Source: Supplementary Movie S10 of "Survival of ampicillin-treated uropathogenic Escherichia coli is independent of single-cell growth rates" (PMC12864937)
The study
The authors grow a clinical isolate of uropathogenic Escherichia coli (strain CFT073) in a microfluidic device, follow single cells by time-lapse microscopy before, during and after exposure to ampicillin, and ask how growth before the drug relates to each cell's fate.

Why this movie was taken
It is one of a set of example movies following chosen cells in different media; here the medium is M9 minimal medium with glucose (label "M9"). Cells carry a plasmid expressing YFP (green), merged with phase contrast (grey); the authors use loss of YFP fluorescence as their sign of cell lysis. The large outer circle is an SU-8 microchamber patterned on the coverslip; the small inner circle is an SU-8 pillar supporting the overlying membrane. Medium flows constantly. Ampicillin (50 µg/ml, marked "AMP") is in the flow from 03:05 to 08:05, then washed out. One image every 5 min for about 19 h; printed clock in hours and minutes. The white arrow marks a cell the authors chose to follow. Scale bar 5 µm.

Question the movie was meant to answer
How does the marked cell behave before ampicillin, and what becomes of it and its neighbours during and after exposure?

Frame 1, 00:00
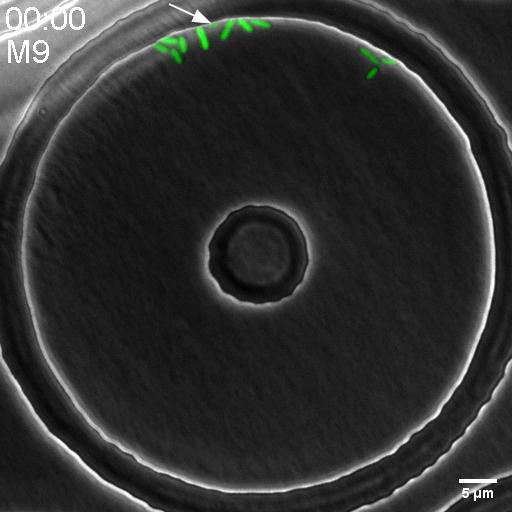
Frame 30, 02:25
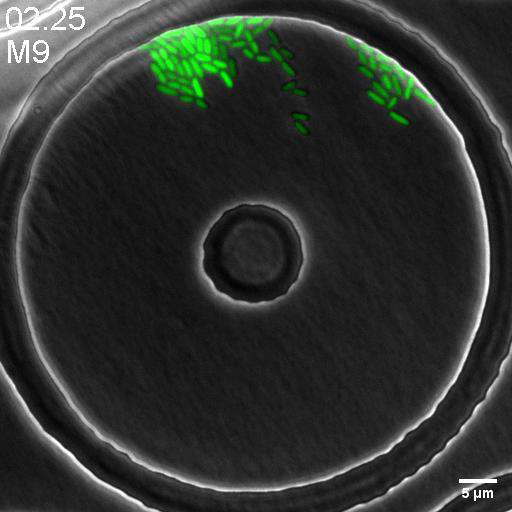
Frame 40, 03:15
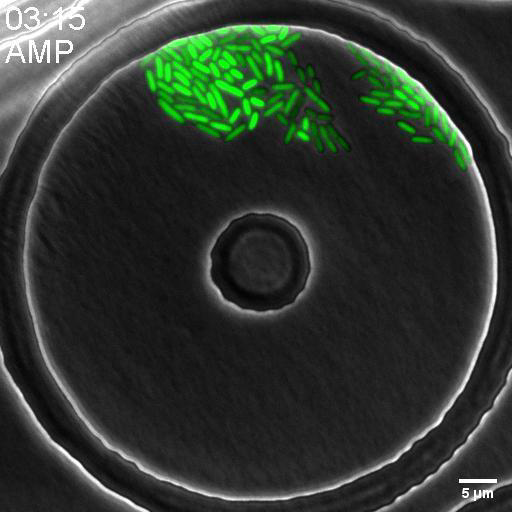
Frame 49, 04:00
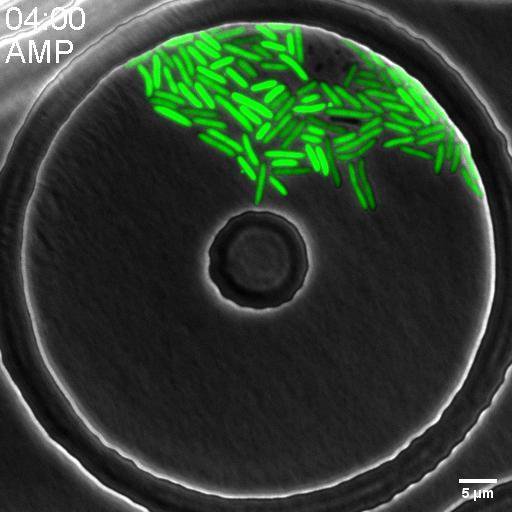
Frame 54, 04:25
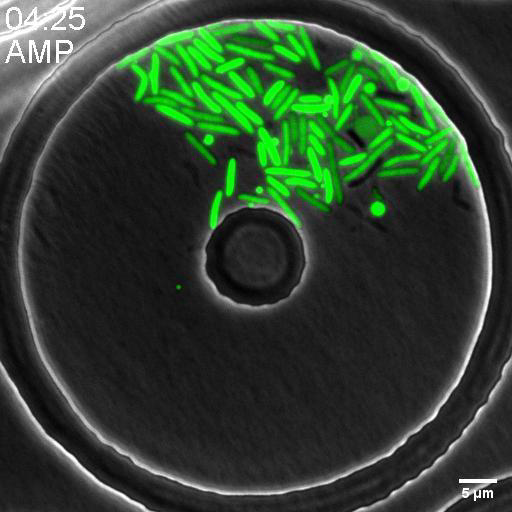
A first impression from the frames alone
A cell arrested before the drug appears to wake about 45 min into ampicillin, lengthens more than threefold, then bulges and lyses. Seen: a faint cell about 1.4 µm long does not grow through at least 02:00 while its neighbours divide. What is very probably the same cell lengthens from about 03:50, reaches nearly 5 µm by 06:10, bulges at 06:15 and has lost its YFP by 06:20. Established: beta-lactams mainly kill cells that are building wall. Inference: survival of an arrested cell may depend on staying arrested through the exposure, so time of waking could matter more than growth state at drug arrival. Waking may be chance, or triggered by neighbour loss, since lysing cells free space and release nutrients. Identity is uncertain between about 02:15 and 03:35 because of crowding.

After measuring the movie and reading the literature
A resting cell wakes under ampicillin, then bursts
One bacterium that was not growing before ampicillin began to lengthen while the drug was present and then burst, a sequence the authors already report for about 89% of the non-growing cells that burst in this medium.

Two tests that the wider claim needs could not be run: waking time against fate in many cells from raw stacks, and waking with and without lysing neighbours. Identity of the cell across 02:10-03:00 is also unproven. What follows is one cell in one movie.

The observation holds. The arrowed cell is a faint rod against the wall, 0.93-1.33 µm in the first 35 minutes and still short by eye near 02:00 while neighbours divide. After the glare a short faint cell is in the same niche; I think it is the same one, at 85-90%. Ampicillin enters at 03:05. The cell lengthens from about 03:50, give or take 15 minutes. Half-maximum lengths climb unevenly from about 3 µm at 05:35 to 4.4 µm at 06:10, with dips to 3.27 µm; a more generous measure rises at each frame from 4.10 to 5.37 µm. At 06:15 a bulge forms, and at 06:20 the YFP is gone. Phase is absent then, so lysis is read from YFP, as the authors do.

The other movies show other outcomes. Of three readable surviving marked cells, two stayed arrested through the drug (S3; S8) and one, S9 in αMG, elongated in it, then divided. In S4 a cell lysed without elongating. S11 was unreadable. These are chosen examples, so they show only that waking is neither always fatal nor needed for lysis.

The paper had asked this. It says the timing of awakening did not affect fate. Its Fig. S8 legend gives about 89% of lysed non-growing cells in M9 as waking in the drug first, 8.1% lysing without elongation, and about 69% of survivors also waking in the drug. So this cell is typical of the largest class, and the strict rule, survive only by staying arrested, is wrong.

A weaker form is not excluded. With 71.4% lysis in M9, those percentages imply about 24% survival for cells that woke in the drug and 54% for those that did not. This is my arithmetic. It assumes the survivor chart is for M9, which the legend does not state, and a reconstruction with 37 lysed and 16 surviving cells gives p about 0.1. It leans towards the first reader but does not establish it.

The cause of waking is untested. A bright wall neighbour vanishes at 03:45, one event that also unmasks the cell. Bulk work already linked earlier regrowth to more efficient ampicillin killing (PMC4770409). I score it low: real, and in the source paper.

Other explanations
(1) Wrong cell: the lengthening cell is a dim neighbour. For: hidden in frames 27-37, and other dim cells lie just below. Against: same place beside the same rod, same dimness, still short on reappearance; the authors' legend says the marked non-growing cell lyses. About 10-15%. (2) Neighbour lysis triggered waking. For: a bright wall neighbour disappears at 03:45, just before elongation is visible. Against: a single event, and the same loss makes the cell visible. Cannot tell; not testable here. (3) Elongation only seems to begin because neighbours leave. Against: length still rises from 05:35 to 06:10 when the cell is isolated. Rejected for the late phase, open for the onset. (4) Very slow growth, not arrest, before the drug: not excluded after 00:35, since no clean lengths exist. (5) Waking time has no effect on fate, as the authors say: not excluded by the small implied counts.

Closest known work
Nearest: PMC12864937, the source (opened): same cell and same phenomenon, with population percentages in the Fig. S8 legend. What is left: a frame-by-frame length record of one cell, and a hand re-reading of the percentages. PMC12074638 (opened, passages only): single-cell ampicillin histories in K-12 E. coli; finds growing and non-growing persisters, and more survival of non-growing cells after stationary phase; the passages I read do not compare waking time in the drug with fate. PMC4770409 (opened, passages only): in bulk wild-type E. coli leaving stationary phase, earlier regrowth goes with more efficient ampicillin killing; same idea in bulk, not single cells, not arrested cells in a growing culture. PMC7904209 and PMC9927147 (abstract openings only): model of waking time; killing kinetics of stationary-phase cells.

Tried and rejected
My first version called the interpretation unsupported; on checking, the legend percentages rule out the strict rule but lean towards a tendency, so I changed it. Half-maximum lengths at 00:50-01:35 and 04:35-04:55 failed because bright rods touch the cell. Phase drift correction failed without phase, so frames 66-93 were registered on green. First crops of S4 and S11 missed the marked cells and were redone. The S8 track has two outliers, 2.87 µm at 04:00 and 1.02 µm at 09:00; otherwise 1.44-2.02 µm up to 09:10, then rising to 4.08 µm at 10:40. The 04:00 outlier is probably defocus (not checked in that frame). S9, S3 and S4 lengths were judged by eye, not measured. S11 could not be read.

